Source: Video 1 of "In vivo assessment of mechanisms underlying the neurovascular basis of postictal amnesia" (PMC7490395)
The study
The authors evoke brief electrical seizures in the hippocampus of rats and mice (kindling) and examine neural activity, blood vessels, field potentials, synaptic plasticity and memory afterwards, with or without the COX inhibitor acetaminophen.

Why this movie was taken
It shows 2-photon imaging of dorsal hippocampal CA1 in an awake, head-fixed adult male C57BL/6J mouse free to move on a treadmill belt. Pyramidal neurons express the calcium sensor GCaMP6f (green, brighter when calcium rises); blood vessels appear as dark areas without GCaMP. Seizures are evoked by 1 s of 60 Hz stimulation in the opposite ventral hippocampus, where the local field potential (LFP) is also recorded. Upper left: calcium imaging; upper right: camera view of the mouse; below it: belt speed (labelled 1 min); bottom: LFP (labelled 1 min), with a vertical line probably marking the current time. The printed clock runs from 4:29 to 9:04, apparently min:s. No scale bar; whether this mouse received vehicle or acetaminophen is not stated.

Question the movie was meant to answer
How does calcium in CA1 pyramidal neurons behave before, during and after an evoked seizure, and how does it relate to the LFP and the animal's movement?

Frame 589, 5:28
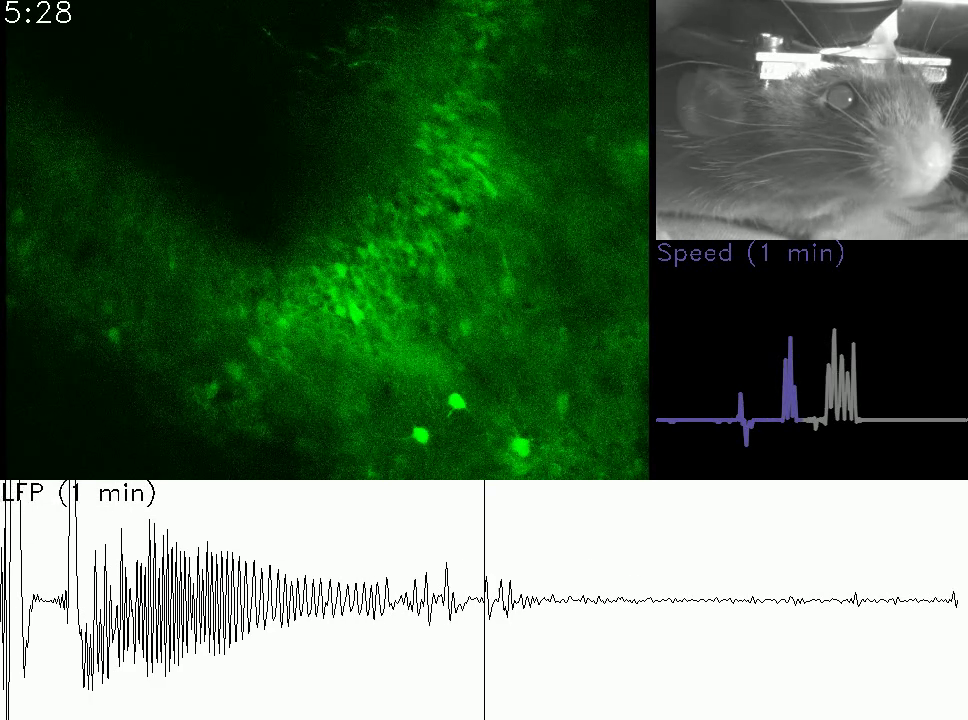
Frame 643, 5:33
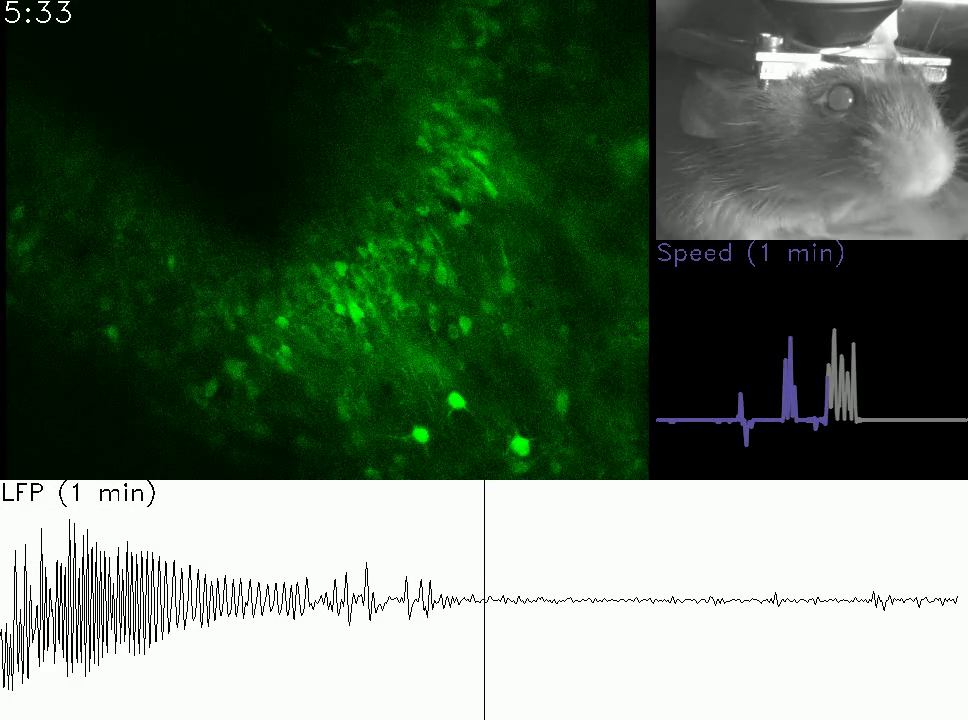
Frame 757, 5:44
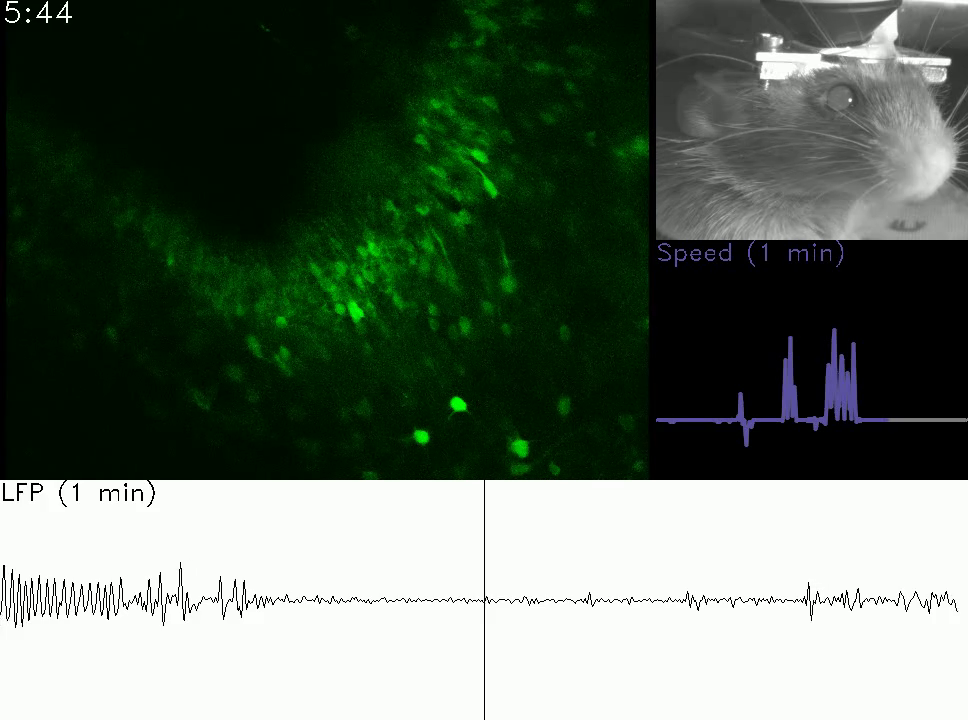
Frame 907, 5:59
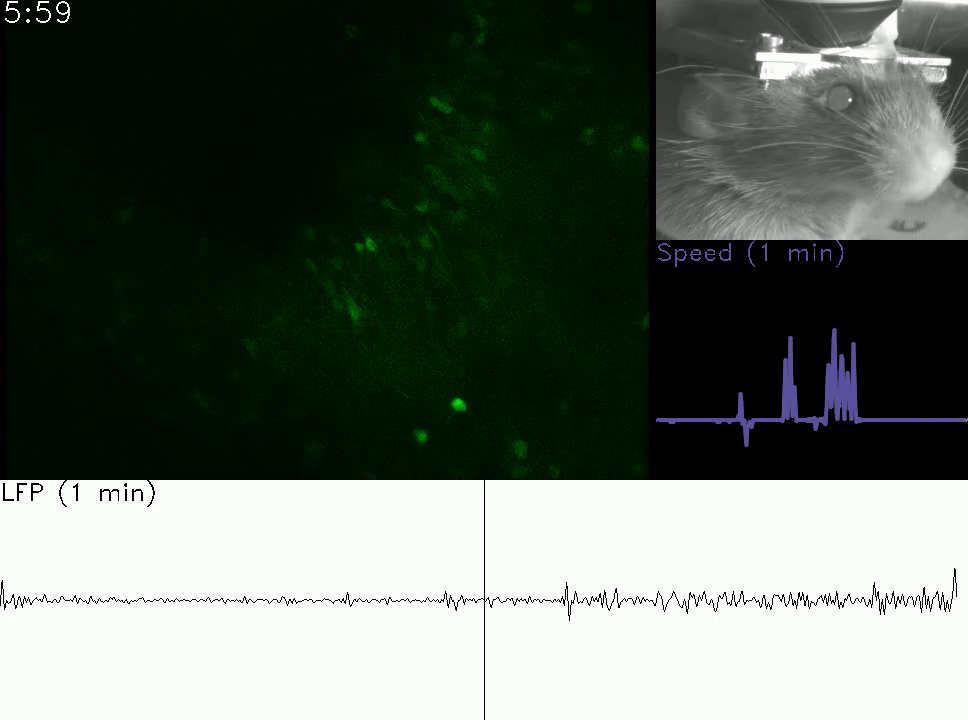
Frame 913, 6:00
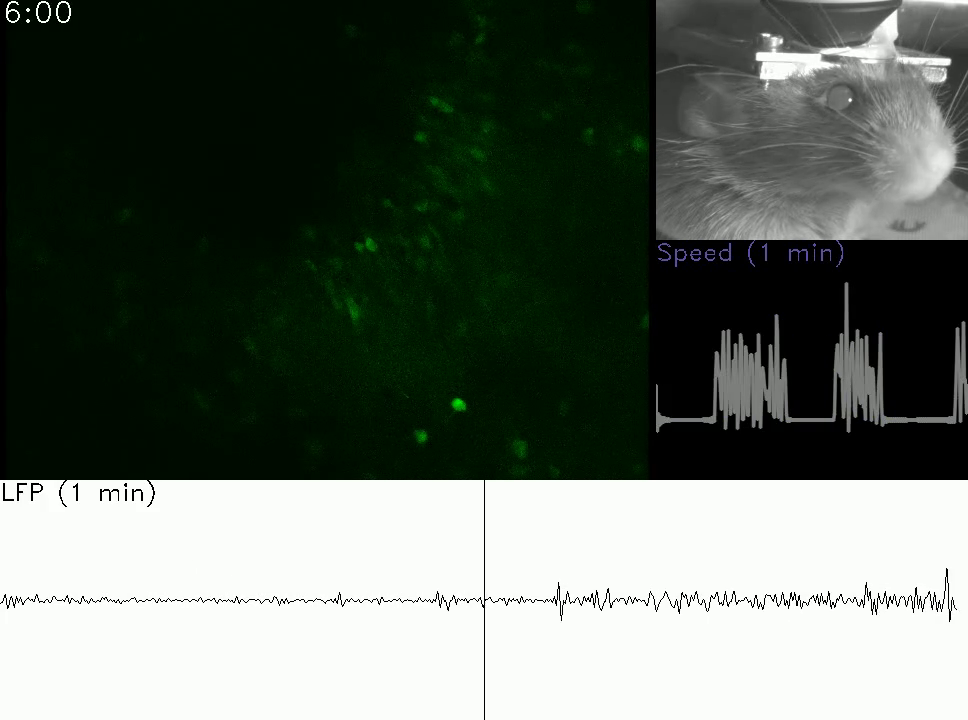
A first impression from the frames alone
Somatic calcium is released in the reverse order of wave arrival. Seen, with timings from the notes: the last-reached arm drops first (half by about 5:49), then the middle (about 5:53–5:54), then the first-reached upper stretch (about 5:55–5:56). High-calcium duration therefore differs along the layer (about 29 versus 37 s). A fixed clearance time would give the same order as arrival. Inference: a recovery front runs backward, or a gradient in injury severity, pump capacity, perfusion or oxygen sets recovery time. The entry end may be the most vulnerable or most strongly hit tissue.

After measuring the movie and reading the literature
First-hit hippocampal cells stay calcium-loaded longest after seizure
In one seizure in one mouse, a calcium wave crossed a strip of hippocampal neurons in about 4 seconds, and the neurons then lost their calcium over about 12 seconds in roughly the opposite order; why is untested, and cells hit at the same moment still recovered at different times depending on where they lay.

This is one seizure in one mouse, with no second event, wave direction, structural channel or oxygen signal. Why recovery is ordered as it is could not be tested.

What is seen is clear. About 20 s after stimulation a calcium wave crosses CA1 from upper right to left. Along the pyramidal layer, cells reached later recover earlier: in 133 cells, 4217 of 4526 pairs separated by more than 1 s at onset are reversed at offset (93%); in the 179 layer cells, 86%; in all 264, 77%. Medians for recovery are 5:46.6 in the far arm, 5:52.5 in the middle and 5:54.8 in the upper stretch, after 25.8, 33.3 and 36.7 s of high calcium. The order survives other thresholds, neuropil subtraction, block averaging and motion-tolerant readouts, and is visible in brightened frames.

There are exceptions. Onset and offset are unrelated within the upper stretch (n=44) and in the lower-right cells outside the layer (n=47), which are hit early and recover early. Cells reached within the same half second still recover 7-13 s apart, sorted by position across the layer in six of seven onset bins (rho -0.61 to -0.71; -0.29 in the other). So arrival time cannot be the whole story. Neighbours recover together while a cell's own brightness matters little, suggesting regional conditions.

Other results favour a backward front. In the layer band arrival time predicts held-out cells as well as a five-term position model (R2 0.62 each), and still relates to recovery given position along the layer (-0.40). Off-layer cells as a group also reverse (-0.51, n=85). I first thought position clearly won; that was too strong. I keep a place-dependent recovery map at about 0.5 and a backward front at about 0.22. Injury severity, pump capacity, perfusion and oxygen, offered by the first reader, are all untested; the wave's weaker amplitude in the far arm fits milder invasion but also lower expression or focus.

The paper reports the wave, its direction and its likeness to spreading depolarization. Fig. 1c, sorted by arrival, shows by eye a ragged recovery edge without clear reversal, apparently in another recording, which speaks against a general rule. Supplementary Fig. 1 maps onset only.

The nearest paper I opened, PMC13005767, explains that depolarization lasts longer where supply is poor. Left as new is the cell-by-cell reversed recovery order along CA1 in this event. I did not find it reported, but searched only open papers and read passages. It is a modest new case of place-dependent recovery.

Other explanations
1. True backward recovery front, or arrival time itself setting duration. For: reversal in 93% of band pairs; fitted gradients 149 degrees apart; onset predicts offset after allowing for position along the layer (-0.40) and off-layer cells share the trend (-0.51). Against: cells reached together recover 7-13 s apart; no relation in the lower-right group (n=47) or upper stretch (n=44); latest recovery is inside the entry end. About 0.22.
2. Stronger invasion near entry as sole cause. For: wave peak falls from 174 at its maximum to 45 grey levels at the far arm; block offset tracks peak, 0.51, and peak/baseline, 0.47, in the layer. Against: 0.13 over all blocks; plateau explains R2 0.10 of single-cell offset; brightness also reflects expression. About 0.12. It could also be one cause of the preferred map.
3. Focus, tilt or motion. For: apparent shifts of 2-5 px; late fluorescence 0.65-0.84 of pre-seizure. Against: motion-tolerant readouts keep the order (-0.77, -0.76). Axial movement remains untested without a structural channel. About 0.08.
4. Neuropil, saturation or threshold choice. Against: subtraction leaves -0.65, four offset measures agree, 0-6% of spots near saturation by region. About 0.03.
5. Oxygen or vessel distance: not testable here; would be a cause of the preferred map. About 0.05 is left for other causes.

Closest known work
Nearest opened on mechanism: PMC13005767 (passages), review of spreading depolarization: repolarization costs energy and is delayed where perfusion falls, so local duration varies. Same: place-dependent duration. Left as new: reversed recovery order of calcium, cell by cell, along a CA1 layer in one event.
PMC7490395 (source, passages): same experiment; wave onset order and direction, recovery order not analysed.
PMC10809036 (passages): two-photon calcium in PTZ seizures, cortex, terminal spreading wave, cell-by-cell onset detection; no offset order in passages read.
PMC13607438 (passages): hippocampal seizure-induced depolarization smaller and shorter than pinprick-induced and spatially limited; electrodes, no cellular recovery order.
PMC8663723 (passages): hippocampal slices, half-duration 53 s; no spatial recovery order in passages read.
PMC7566700 (passages): cortical vessels and oxygen after seizures; no recovery order.
PMC8044138, PMC5736969, PMC3137632 seen only in search results, not opened.

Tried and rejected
Rejected: fixed clearance time (durations 21.7 to 37.6 s along the layer); cell-intrinsic calcium load (local residual correlations with plateau, peak and peak/baseline -0.23 to 0.04 raw; seizure-phase rise was weakly positive, 0.21-0.26); neuropil, threshold and in-plane motion artefacts. Withdrawn: my earlier statement that off-layer cells do not follow the reversal. As a group they do (73% of pairs, rho -0.51, n=85); only the lower-right group does not. Also withdrawn: that position beats arrival in the layer band; blocked cross-validation ties them. Not run: vessel distance (vessels not segmented), digitising Fig. 1c (figure files not available to scripts).

